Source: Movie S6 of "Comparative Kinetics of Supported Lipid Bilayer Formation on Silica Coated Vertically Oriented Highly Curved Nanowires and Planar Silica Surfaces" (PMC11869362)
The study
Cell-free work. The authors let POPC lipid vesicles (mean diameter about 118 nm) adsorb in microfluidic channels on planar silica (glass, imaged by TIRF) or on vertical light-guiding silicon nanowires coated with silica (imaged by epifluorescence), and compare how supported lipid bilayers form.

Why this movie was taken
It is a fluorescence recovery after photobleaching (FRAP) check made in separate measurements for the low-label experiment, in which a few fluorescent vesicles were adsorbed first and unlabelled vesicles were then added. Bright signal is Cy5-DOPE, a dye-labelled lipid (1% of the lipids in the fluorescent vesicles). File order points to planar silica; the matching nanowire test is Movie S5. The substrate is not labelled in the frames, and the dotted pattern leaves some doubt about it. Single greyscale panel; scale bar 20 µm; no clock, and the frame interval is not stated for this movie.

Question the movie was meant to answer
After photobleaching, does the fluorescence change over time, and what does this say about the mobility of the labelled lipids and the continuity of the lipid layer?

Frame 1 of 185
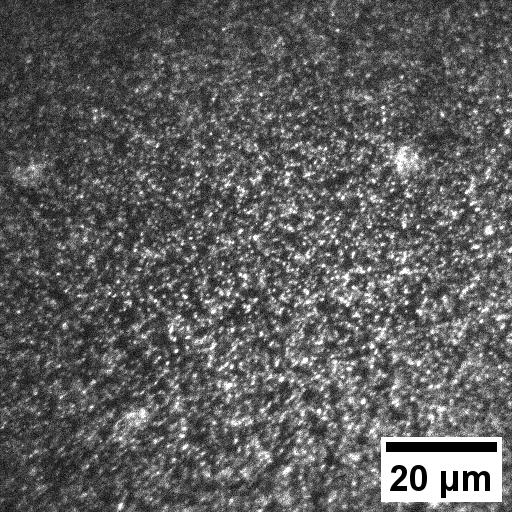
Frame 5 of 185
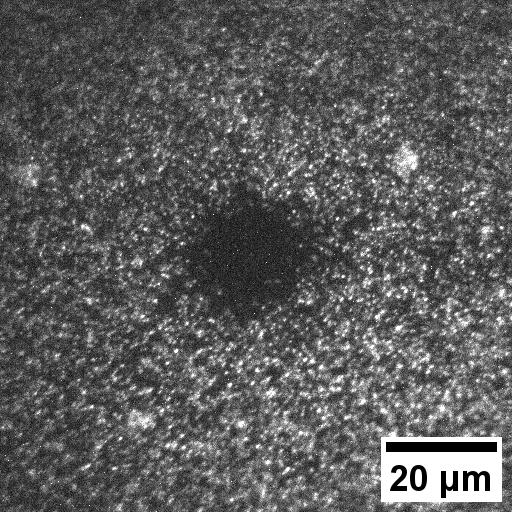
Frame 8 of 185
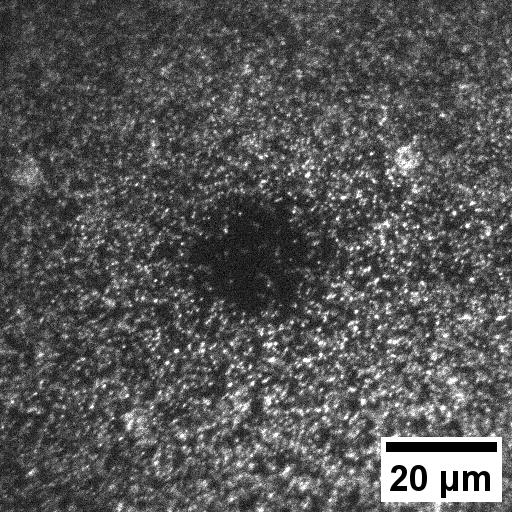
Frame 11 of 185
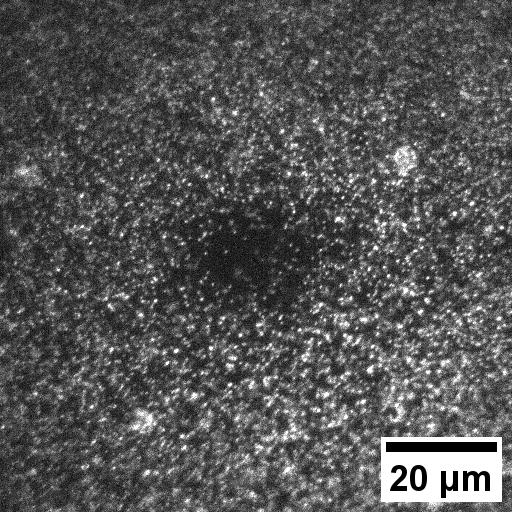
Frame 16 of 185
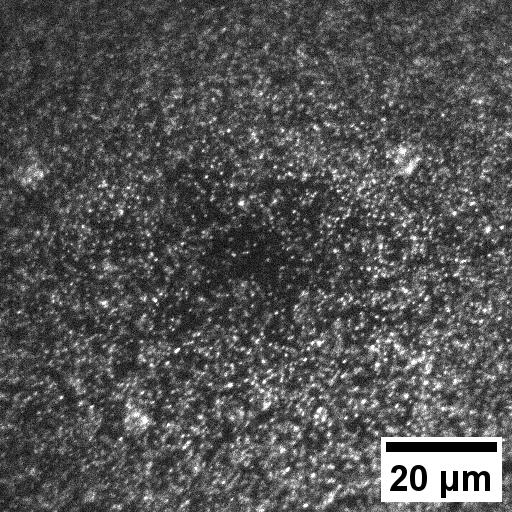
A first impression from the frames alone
The pinned label never re-forms in the bleached core, so it may be a fossil map of where the first labelled vesicles landed. Seen in frames (with averaging, as in the notes): several fixed puncta per 100 µm² persist outside the spot. They are missing around the bleach centre to the end, although mobile live Cy5-DOPE reaches the centre by about frame 27 and keeps passing through. Established: a site that captures and releases lipids reversibly should pick up live label again if exchange is faster than the observation. Inference: the pinning is not ordinary fast trapping from the fluid film. The label was probably fixed when the bilayer formed, for example where labelled vesicles first touched bare silica, as lipid held in the silica-side leaflet or as unfused remnants. The background does not explain a bleachable, non-exchanging minority inside an otherwise fluid bilayer.

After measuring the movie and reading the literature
Stuck lipid dyes stay gone after bleaching
In one movie of a fluid lipid film, about a twentieth of the dye light comes from labelled lipids stuck one or a few at a time at fixed spots, and when a bleaching flash erased them the moving dye that flowed back did not refill the spots in three minutes.

What is not tested comes first: this is one film and one bleach, with no lipid-free glass, no leaflet quenching and no field followed from vesicle landing to FRAP. None of the three other movies opened gives a clean repeat.

A supported bilayer is a two-dimensional fluid, so bleached dye should be replaced by dye flowing in. Averaging the frames shows that some of the dye does not move: sharp fixed spots cover the film except around the bleach. Correlating frames over time isolates them. Before the bleach the core had a normal fixed signal (144, against a median of 101 in similar discs); afterwards it stayed near zero while mobile dye returned. Old sites refilled by 0.9 ± 4.2% (windows range from -0.1 to 5.3%), so refill up to about 10% is not excluded. None of 601 fixed sites lies within 10 µm of the centre. The same measure shows full refill on nanowires.

The stronger evidence is outside the bleach. Of 664 early sites 196 were lost, and 2 of 446 late sites were new; at one common threshold the numbers are 245 of 664 and 1 of 382. Planted one-dye gains were found 87.5% of the time. Steps match one mobile dye, 294 down and 1 up. The pins are mostly one to a few dyes and hold about 5% of the light, inside the 12% immobile fraction the authors quote.

Trapping has not stopped altogether. Stays of about 8-15 s in the core exceed a time-matched shuffle (41 against 19.6, range 15-26), though slow diffusion could do this; 25 s stays do not (1 against 0.5). In the younger film of the formation movie some captures begin tens of seconds after formation. The dim pattern in the high-label film partly returned, for reasons I could not separate.

So the long-lived pins are not in fast exchange with the film: supported. That they map where labelled vesicles landed is not: only 4 of 18 fixed spots lie on a vesicle, the chance level, and 11 of 18 had no label just before formation. The exception is the brightest seven, 4 of which sit on vesicles (p = 0.04), two being remnants present throughout. Fig. 4b agrees that landing sites empty. When and why the pins were set is inference; glass impurities and bleach damage remain open.

The paper gives only mean recovery. Lipids immobile for their whole lifetime are in print (PMC4021860; also PMC4704007), and an immobile fraction by definition does not recover. What is new is a count of captures against losses in one film.

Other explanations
1. Fossil map of where labelled vesicles landed (about 0.1). Against: in si_009, 4 of 18 fixed spots lie within 2.5 px of a vesicle, against 22% (p = 0.55) or 17% (p = 0.33) by chance; at a middle threshold 4 of 12 (p = 0.25) and 3 of 12 (p = 0.30); 11 of 18 had no label just before formation. The same measure gives 87% for vesicles that stayed put (n = 379). Vesicle-pattern slope falls to 0.026 ± 0.009 and then 0.008 ± 0.008. For: of the 7 brightest spots, 4 are on first-frame vesicles (p = 0.04) or 3 on late ones (p = 0.10); an earlier binning gave 5 of 13 (p = 0.05). The two brightest existed before formation. Different field, heavily bleached, few spots.
2. Unruptured vesicles or large remnants. Unlikely for most (one to a few dyes; a whole vesicle should carry hundreds, inference). Possible for the brightest. The 2-4 µm patches are another class: one, 5.3 µm from the centre, did refill (79 against 50 local).
3. Fluorescent impurity on the glass. Not excluded; one-dye steps resembling mobile Cy5-DOPE argue mildly against.
4. Reversible trapping, fast compared with 180 s, as the cause of the long-lived pins. Disfavoured by the 196:2 and 245:1 counts and by core refill.
5. Bleach pulse destroyed the sites, or dark bleached lipid still fills them. Not excluded in the core; does not explain the few gains outside.
6. Artefact: drift, low label, pin-poor core, uneven detection. Disfavoured.

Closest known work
PMC4021860 (passages opened), nearest: single Atto647N lipids on mica-supported DOPC; some immobile for their whole lifetime, put down to membrane defects or surface sticking, others switching fast/slow over seconds. Same two behaviours; no bleach-and-refill test and no gain/loss count.
PMC4704007 (passages opened): immobile and mobile DiD in one supported bilayer; immobile ones found by cross-correlating successive images, essentially my measure. No bleach or refill.
PMC12087848 (passages opened): says a small fraction of labelled lipid transiently adsorbs to the substrate, citing others.
PMC11957375 (passages opened): heterogeneous single-lipid mobility, but no localised slow spots.
PMC3913624 (passages opened): dye-bilayer interaction, background.
PMC11869362 (source, passages opened): mean immobile fraction only.
Left as new: a count of long-lived captures against losses, and site-resolved lack of refill, in one POPC film on silica.

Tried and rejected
Median-spot counts over 10-20 frames: mobile dye gives false spots and many negative peaks. Core short-stay null drawn from the whole movie (41 against 12) replaced by a time-matched one (41 against 19.6): the excess shrank but stayed. 8-frame stays 245 against 181 (163-202), possibly slow diffusion. Loss/gain thresholds differed at first; repeated at one threshold. The 'absent' criterion is not symmetric: random outer background passes 75% early and 81% late, too small to explain 196:2. Early 38-50% vesicle coincidence in si_009 fell to 5 of 13 and 4 of 18. Drift estimates late in si_009 failed; shifts were scanned, best 0-1 px. The 80-entry si_009 list (truncated) includes one-window flickers, so no rate was drawn. High-label film: fringes and illumination structure.

